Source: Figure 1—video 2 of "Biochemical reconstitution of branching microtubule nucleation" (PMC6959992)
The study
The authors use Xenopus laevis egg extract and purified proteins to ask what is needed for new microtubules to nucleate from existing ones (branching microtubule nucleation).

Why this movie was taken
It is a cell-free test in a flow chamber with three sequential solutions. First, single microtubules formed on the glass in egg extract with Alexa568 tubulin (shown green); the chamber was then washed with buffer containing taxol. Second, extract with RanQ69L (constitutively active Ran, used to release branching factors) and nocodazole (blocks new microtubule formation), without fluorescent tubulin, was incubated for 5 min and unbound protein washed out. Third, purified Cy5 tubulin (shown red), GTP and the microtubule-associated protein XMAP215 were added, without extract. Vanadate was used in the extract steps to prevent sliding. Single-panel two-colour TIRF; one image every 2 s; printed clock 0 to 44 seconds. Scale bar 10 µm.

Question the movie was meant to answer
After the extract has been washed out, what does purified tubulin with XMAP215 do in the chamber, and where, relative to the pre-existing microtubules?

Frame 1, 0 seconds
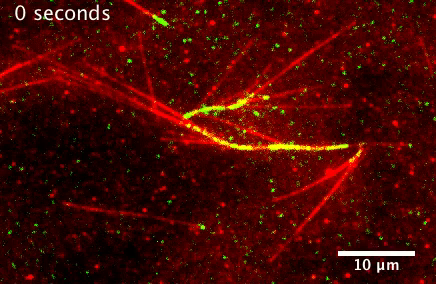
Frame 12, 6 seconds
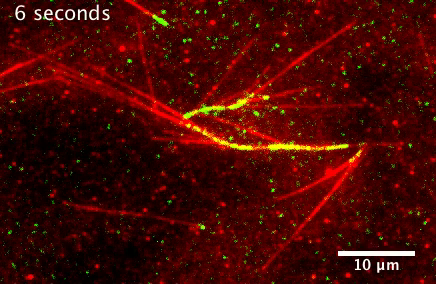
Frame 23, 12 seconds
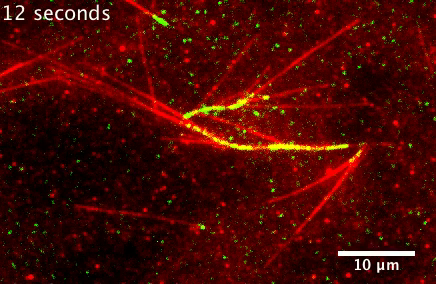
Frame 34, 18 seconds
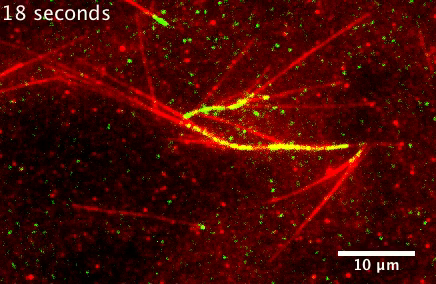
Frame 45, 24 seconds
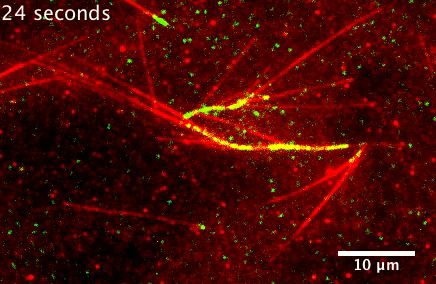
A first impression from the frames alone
A steep side microtubule appears to start on Cy5-only polymer, which never met extract. Seen: a Cy5 microtubule meets the Cy5 bundle several µm beyond any Alexa568 signal. Its base stays put, close to a small bright Cy5 spot, while its far end grows and then loses over 2 µm. It makes a steep angle, roughly 60° by eye, with the bundle's outward direction. Known: Cy5 polymer was made after washout, so extract could not have loaded factors onto it directly. Inference: factors may have moved from template to new polymer, or dissociated and rebound, giving second-generation branching. Otherwise a microtubule crossed the bundle, was captured by it, or started from the glass or from an aggregate at that spot. The steep angle favours crossing or capture over a typical shallow branch.

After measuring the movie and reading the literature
Apparent secondary microtubule branch is probably a crossing
One microtubule that seemed to sprout from newly made microtubules runs straight across the upper strand of a bundle and probably a little beyond the lower one, so it needs no second-generation branching to explain it, although how it began was not filmed.

The test that would decide this, seeing the filament begin, cannot be run: it is already there in the first image. The case is one filament in one movie.

It matters because the authors use this movie to say that branching factors stay where extract put them, and that new microtubules do not appear to start on other branches. A microtubule born on Cy5-only polymer would be a counterexample.

The filament is real. It meets the Cy5 bundle about 4.5 µm from the nearest visible template, at 48-50°. Its base stays put; its far end grows about 2 µm in 16 s, then loses 1.8 µm. There is no drift, and the 86 frames are 23 images.

It does not start on the upper strand of the bundle. Its line runs on into the gap before the lower strand, with excess 101 grey levels against a largest control of 22. Beyond the lower strand there is a weaker signal on the same line: averaged 31 against a largest control of 28. It is positive in 23 of 23 images but above 28 in only 14, fails in the outermost of five windows, and is a blob whose direction cannot be read. So the crossing of the upper strand is shown; passage past the lower strand is probable only.

Two findings weaken a simple crossing. The gap is brighter than the shaft in 23 of 23 images (101 against 72), as if an extra spot sat there, whereas one control crossing in the purified movie was about as bright as the sum of its arms. And an Alexa568 speck lies within 2 px of the junction, expected by chance 7-9% of the time. That speck also makes 'Cy5-only' uncertain, since first-step material met extract.

Free microtubules are common here: in tubulin-only controls, with XMAP215 on purified templates, without Ran, and in a published example that later touches a template. Free microtubules also cross in Figure 3-video 1. Extract branches are shallow (PMC6519983), but purified factors give wide angles, so angle decides nothing.

My reading: crossing about 60%, seed or aggregate at the junction 20%, second-generation branch on the lower strand about 10%, the rest peeling or artefact. The origin and any role of branching factors are untested. One filament neither overturns nor proves the authors' statement. Recording from tubulin addition, with the raw Alexa568 channel, would settle it.

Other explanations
1. Started from a glass-bound seed or aggregate at the junction, about 20%. For: Alexa568 speck within 2 px; extra Cy5 brightness in the gap, 23 of 23 images; a lone microtubule in this field has its static end on an Alexa568 speck. Against: 7-9% chance coincidence; stub beyond, if real.
2. Second-generation branch on the lower Cy5 strand, about 10%. For: dynamic end points away, static end at the bundle, stub weak; purified factors give wide angles (Fig 3F). Against: it passes the upper strand; stub; extract branches are shallow (median 0°, s.d. 9°, PMC6519983); birth unseen. Branching from the upper strand is largely excluded.
3. Template-born microtubule peeling out of the bundle, about 7%. For: strands brighter on the template side. Against: needs a sharp 48-50° kink while the shaft runs straight through the gap.
4. Display artefact, about 3%. Against: no drift, and the end is dynamic.

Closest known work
Nearest: PMC6959992 (source, opened). Same: identical assay, statement that branches do not arise on branches, and a documented free microtubule that later contacts another. Different: that contact is with the template rather than a Cy5 bundle. Left as new: only one more contact of that kind, here probably passing across; no new biology.
PMC6519983 (Thawani 2019, opened): in whole extract, branching recurs on newer microtubules at shallow angles; TPX2 must be deposited first. Different: free factors present.
PMC6959987 (Tariq 2020, passages only): its methods count microtubules ending precisely on another's lateral surface.
PMC6959270, PMC10284871, PMC7338055: search openings only.

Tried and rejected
Drift and repeated frames: no drift, 23 images. Alexa568 along the Cy5 bundle: only the speck, limited by clipping. Peeling from strand brightness: inconclusive. Peak search in the band 17.5-20 px below the upper strand: not significant, 14 against a largest control of 54. Polymer at 20-26 px: none, -3. Stub orientation: uninformative (that script then failed and was rerun as). Crossing control: one node only. Tip tracking of the lone microtubule mis-tracked, so only its kymograph is used. Birth of the filament: impossible to test.

